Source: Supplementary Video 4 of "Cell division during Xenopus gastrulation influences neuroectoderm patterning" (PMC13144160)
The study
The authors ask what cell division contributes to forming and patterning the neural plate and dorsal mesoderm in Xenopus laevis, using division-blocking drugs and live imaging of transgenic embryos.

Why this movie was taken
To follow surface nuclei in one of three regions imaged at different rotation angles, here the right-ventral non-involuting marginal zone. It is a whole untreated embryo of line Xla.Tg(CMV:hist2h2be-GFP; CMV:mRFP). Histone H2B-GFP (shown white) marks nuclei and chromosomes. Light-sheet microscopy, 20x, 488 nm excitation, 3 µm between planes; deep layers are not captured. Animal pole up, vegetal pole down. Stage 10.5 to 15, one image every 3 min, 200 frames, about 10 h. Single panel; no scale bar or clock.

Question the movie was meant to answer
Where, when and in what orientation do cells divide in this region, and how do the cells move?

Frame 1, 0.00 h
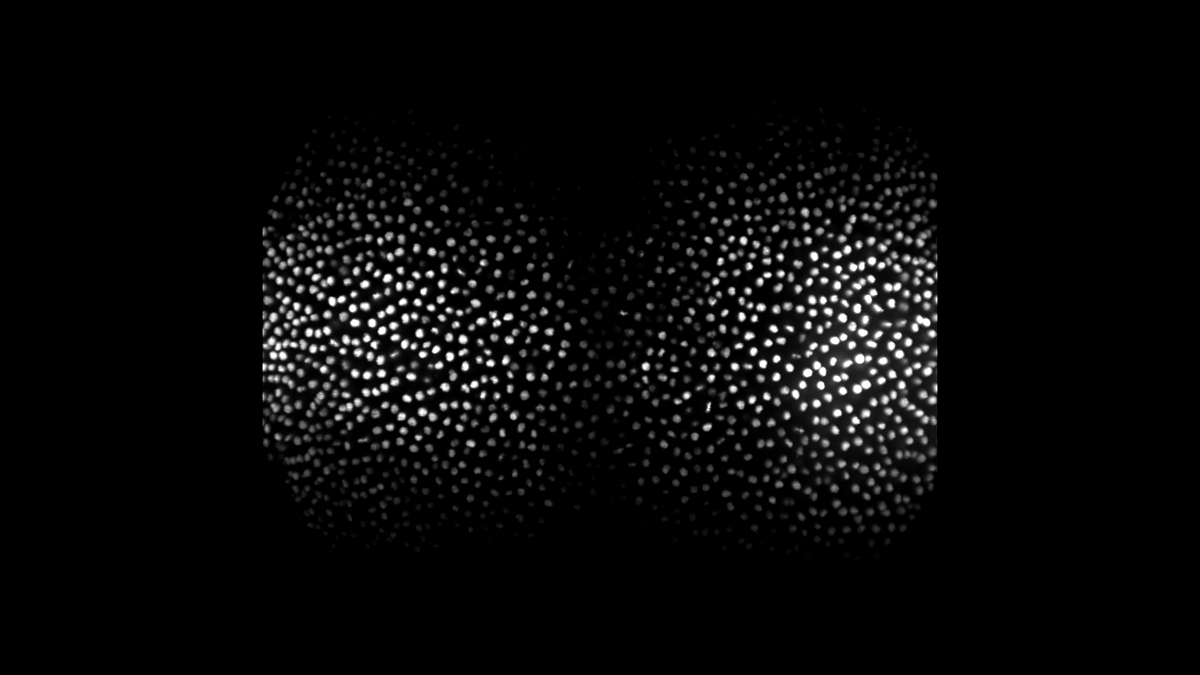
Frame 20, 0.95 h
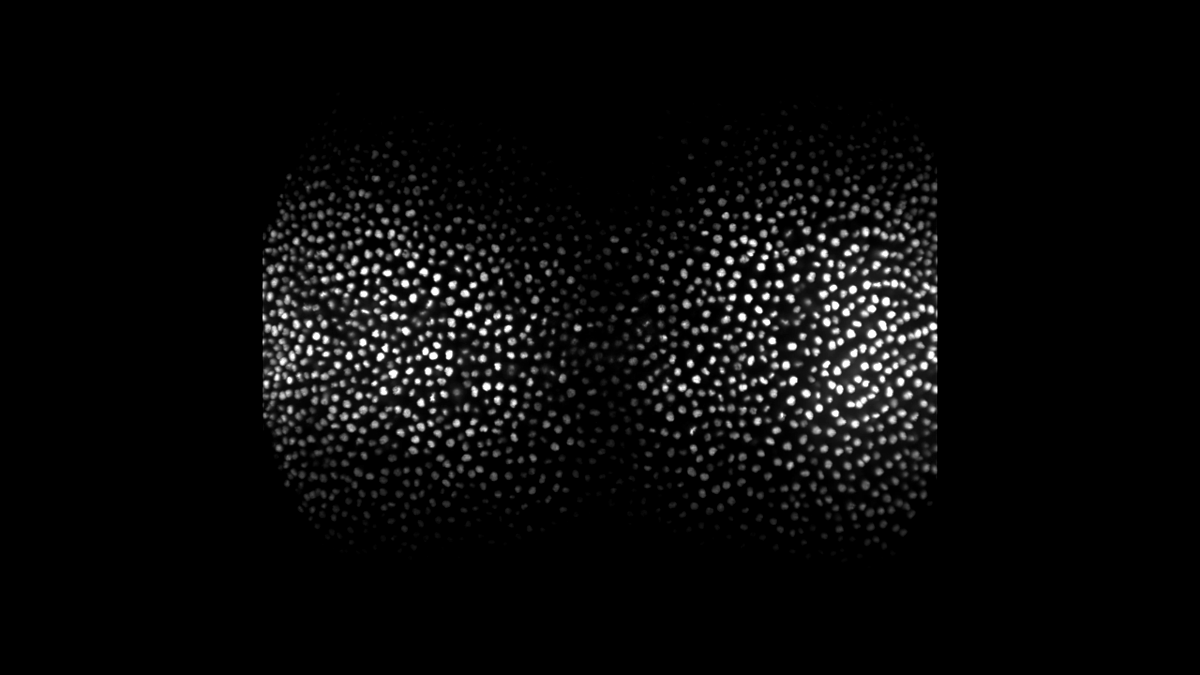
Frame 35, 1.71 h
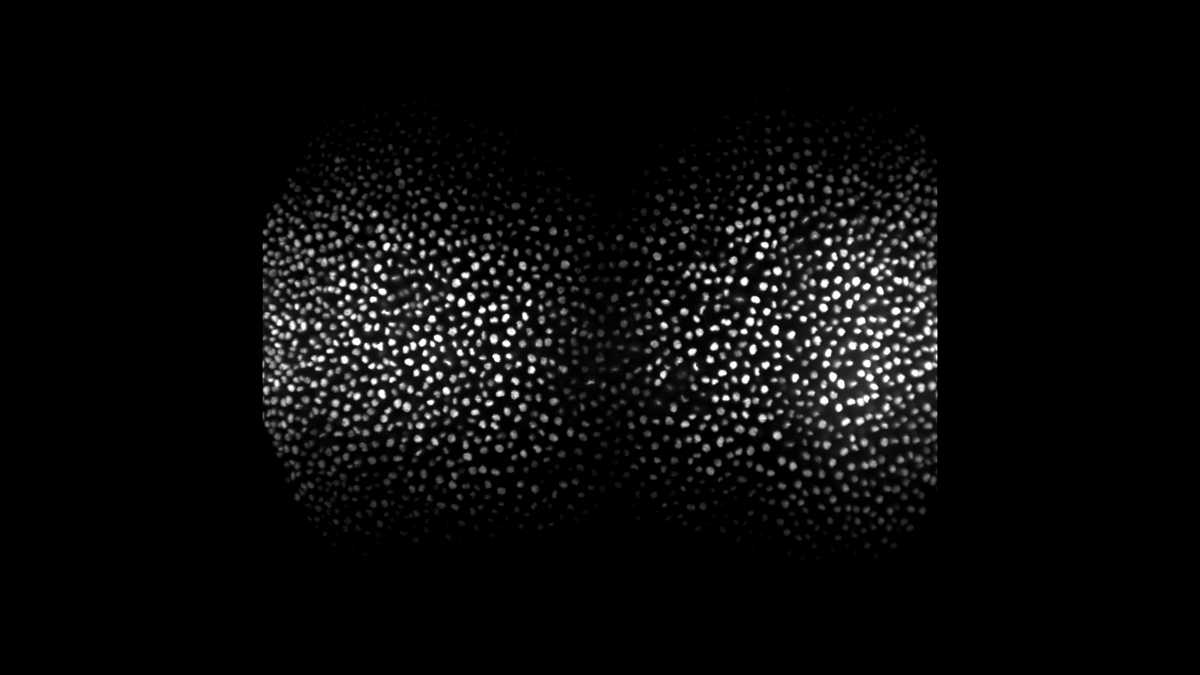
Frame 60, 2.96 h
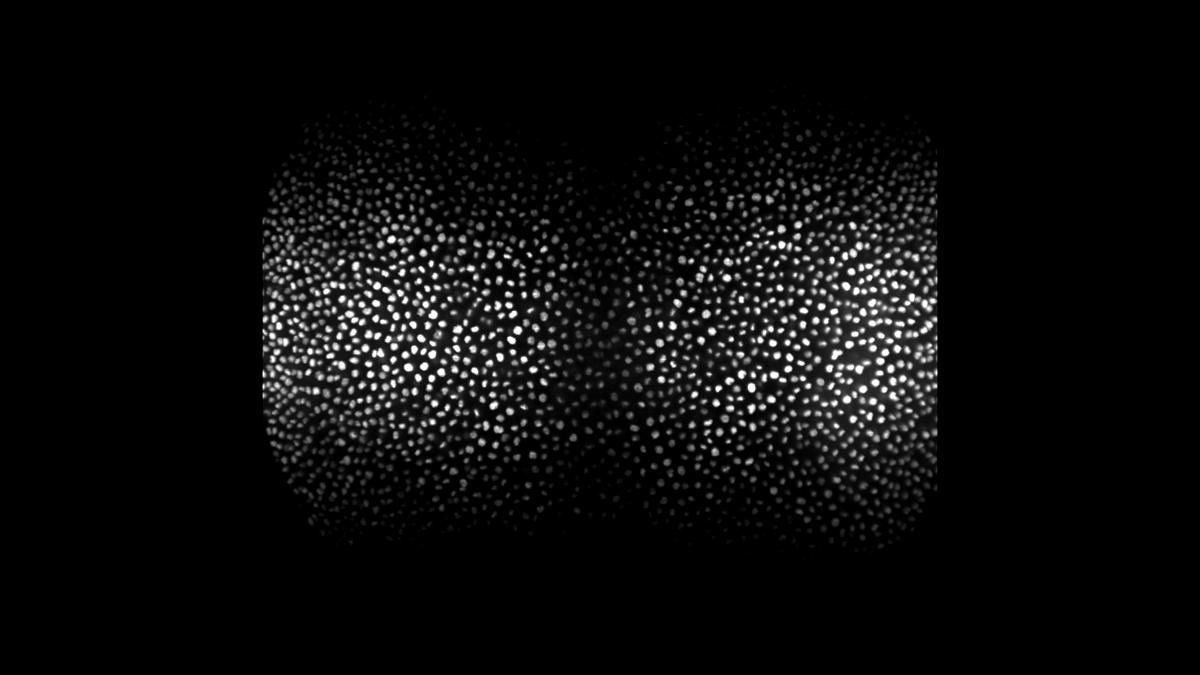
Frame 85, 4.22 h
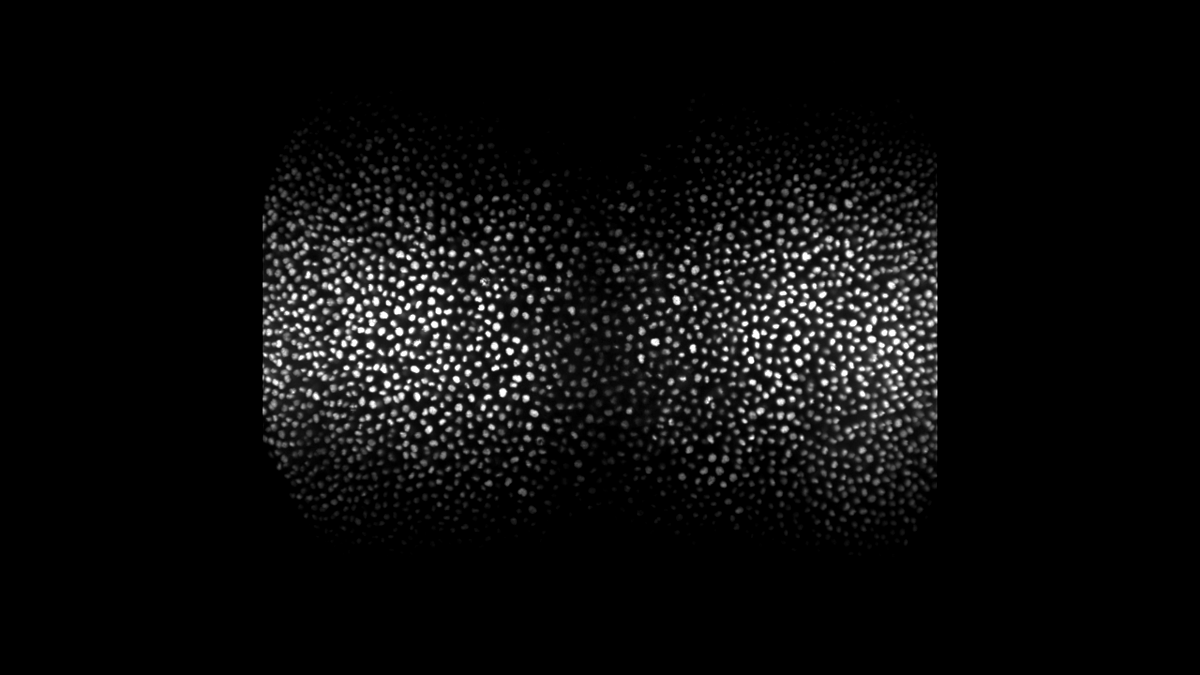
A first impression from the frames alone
Nuclei align with the late stretch but not with an early stretch of similar size. Seen and measured in the notes: patches lengthen by about 30% from animal to vegetal over the first 5.5 h, yet oval nuclei show no shared axis. The later 35-40% dorsal-ventral stretch makes nuclei longer and aligns them on both flanks. In the close-ups, rounded nuclei with mixed axes give way to more elongated ones by 9.4-10 h. Inference: the sheet may pass from a fluid state, where division and neighbour exchange relax cell shape, to a more solid state once division nearly stops, so that strain stays stored in cells and nuclei. Faster late strain, a pull from outside, or smaller and more deformable cells could explain it instead.

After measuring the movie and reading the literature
Cell division may erase nuclear stretching in embryos
In the frog embryo's outer layer, nuclei as a group ignore an early stretch and line up with a later one; nuclei that have not divided tend to follow the stretch in both periods (more strongly later), while newly divided nuclei do not, so frequent division explains much of the contrast without requiring the tissue to stiffen.

What speaks against the reading comes first. The decisive experiment, blocking division and measuring nuclei, is not in these movies. In the main movie's first 2.4 h undivided nuclei show no response (-0.005 [-0.120,0.124], n=203), and pooled undivided nuclei respond more strongly late than early, by 0.070 [0.012,0.124]. Division cannot explain everything.

The first reader saw a sheet stretched twice whose nuclei line up only the second time. As a population statement this holds: early slope of nuclear elongation on strain -0.01 [-0.04,0.03], late 0.14 [0.12,0.16], with a segmentation that recovers known digital stretches. But in this movie the late stretch is over three times larger (0.56 against about 0.15 log units), and the right flank is already slightly dorsal-ventral by frame 41. Left-ventral Video3 gives the matched comparison, -0.33 and +0.34, slopes 0.00 and 0.16, the latter depending on assumed nuclear 3D shape. Dorsal Video2 does not show the contrast.

The proposed cause was a fluid-to-solid change. I asked instead whether early nuclei live long enough undivided to record the stretch. Sibling births were detected in every window, 257-392 pairs early against 12-18 by chance, and 86 and 114 late. In the same early flank fields, nuclei tracked undivided for 2.4 h followed the strain (0.113 [0.067,0.157], n=1418), whereas division-born nuclei did not and leaned slightly across it (-0.069 [-0.114,-0.026], n=1498). Late, undivided nuclei gave 0.180 (n=1766) and the few division-born -0.066 [-0.153,0.021] (n=155). The undivided slope excludes zero in 2 of 4 early flank windows and in the dorsal one. So the change in mix, from about half newborn to 8% of these groups, carries much of the population contrast, and a rise in coupling adds to it.

Limits: nuclei with broken tracks show about zero in both periods, and the large ones among them align early but not late. Newborn nuclei are also smaller, so depth or size could contribute. Undivided nuclei remember their shape for less time early, which a more fluid tissue would also give. Axis and stage are confounded on the flanks. All is one embryo without membranes, and no nucleus was compared before and after dividing.

The paper reports division rate and angle only; Fig 5 and all five supplementary images were opened. The nearest result is that stretched stage-10 ectoderm cells round up within 90 min (PMC6381790). What is left as new is the split by division history. Filming H2B with membranes in division-blocked gastrulae would decide: renewal predicts early alignment, fluidity none.

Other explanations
1. Fluid-to-solid change of the sheet (about 15% as main cause). For: spacing anisotropy keeps 0.29-0.39 of expectation early (5.5 h) against 0.70-0.74 late (3.2-3.4 h); undivided nuclei keep their shape less at 2 h early (autocorrelation 0.13-0.17 against 0.51-0.55); undivided response rises late. Against: at similar window length the main movie retains equally (0.59 and 0.57), though Video3 does not (0.37 against 0.71); early undivided nuclei do respond; the late dorsal plate, more strained, hardly aligns (0.031 [0.005,0.055]), so the change is not embryo-wide. No membranes or force data.

2. Nuclei becoming more deformable or flatter (about 15% as main cause). For: the late-minus-early rise of 0.070 and log aspect ratio 0.23 to 0.34. Against: cannot explain zero in newborn nuclei and positive slope in undivided neighbours of the same window.

3. Larger or faster late strain: true in the main movie, excluded as sole cause by the matched Video3 windows.

4. Intrinsic DV polarity. Axis and stage are confounded on the flanks. Against: undivided early nuclei in Video3 and dorsal windows shift toward AV; late dQ grows with local strain in Video3 (0.13: -0.023; 0.29: 0.060; 0.49: 0.101). Not excluded.

5. Different nuclear classes: division-born nuclei are small (20-27 px against 27-41), so depth or size might matter. Partly countered by large untracked nuclei following strain early, contradicted by the same group late. Not excluded.

6. Curvature, blur, saturation: unlikely for the main movie; Video3's late population slope does depend on assumed 3D nuclear shape.

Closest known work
Nearest opened: PMC6381790. Stage-10 Xenopus animal caps: cells elongate with an imposed stretch and return near unstretched shape by 90 min; divisions follow cell shape. Same: early ectoderm does not keep imposed elongation. Differs: explant, cell outlines, no late stage, no nuclear axis. Left as new: sorting nuclei of the same field by division history and finding strain alignment in undivided but not newborn ones.
PMC13144160 (source, opened): same movies; division rate and angle only.
PMC5361196 (opened): junction tension in dividing and non-dividing blastula cells; not nuclear strain.
Abstract only: PMC7645651 (Tribolium solid-like and fluid-like serosa regions), PMC4811803 (method separating division, rearrangement and shape), PMC5896886 (marginal zone tension rising through neurulation). Searches were keyword searches of open papers only.

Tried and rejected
First segmentation lost most late nuclei; not used. A 3x version timed out. Delaunay spacing as cell-shape proxy: gain only 0.27-0.56 and retention varies with window length. Track age alone as a mark of renewal: rejected, since short tracks also lack alignment late; replaced by detected sibling births. AR>2 objects as mitosis proxy: not specific. Late dorsal windows unreliable (folding plate). The earlier statement that early and late undivided responses do not differ is withdrawn.

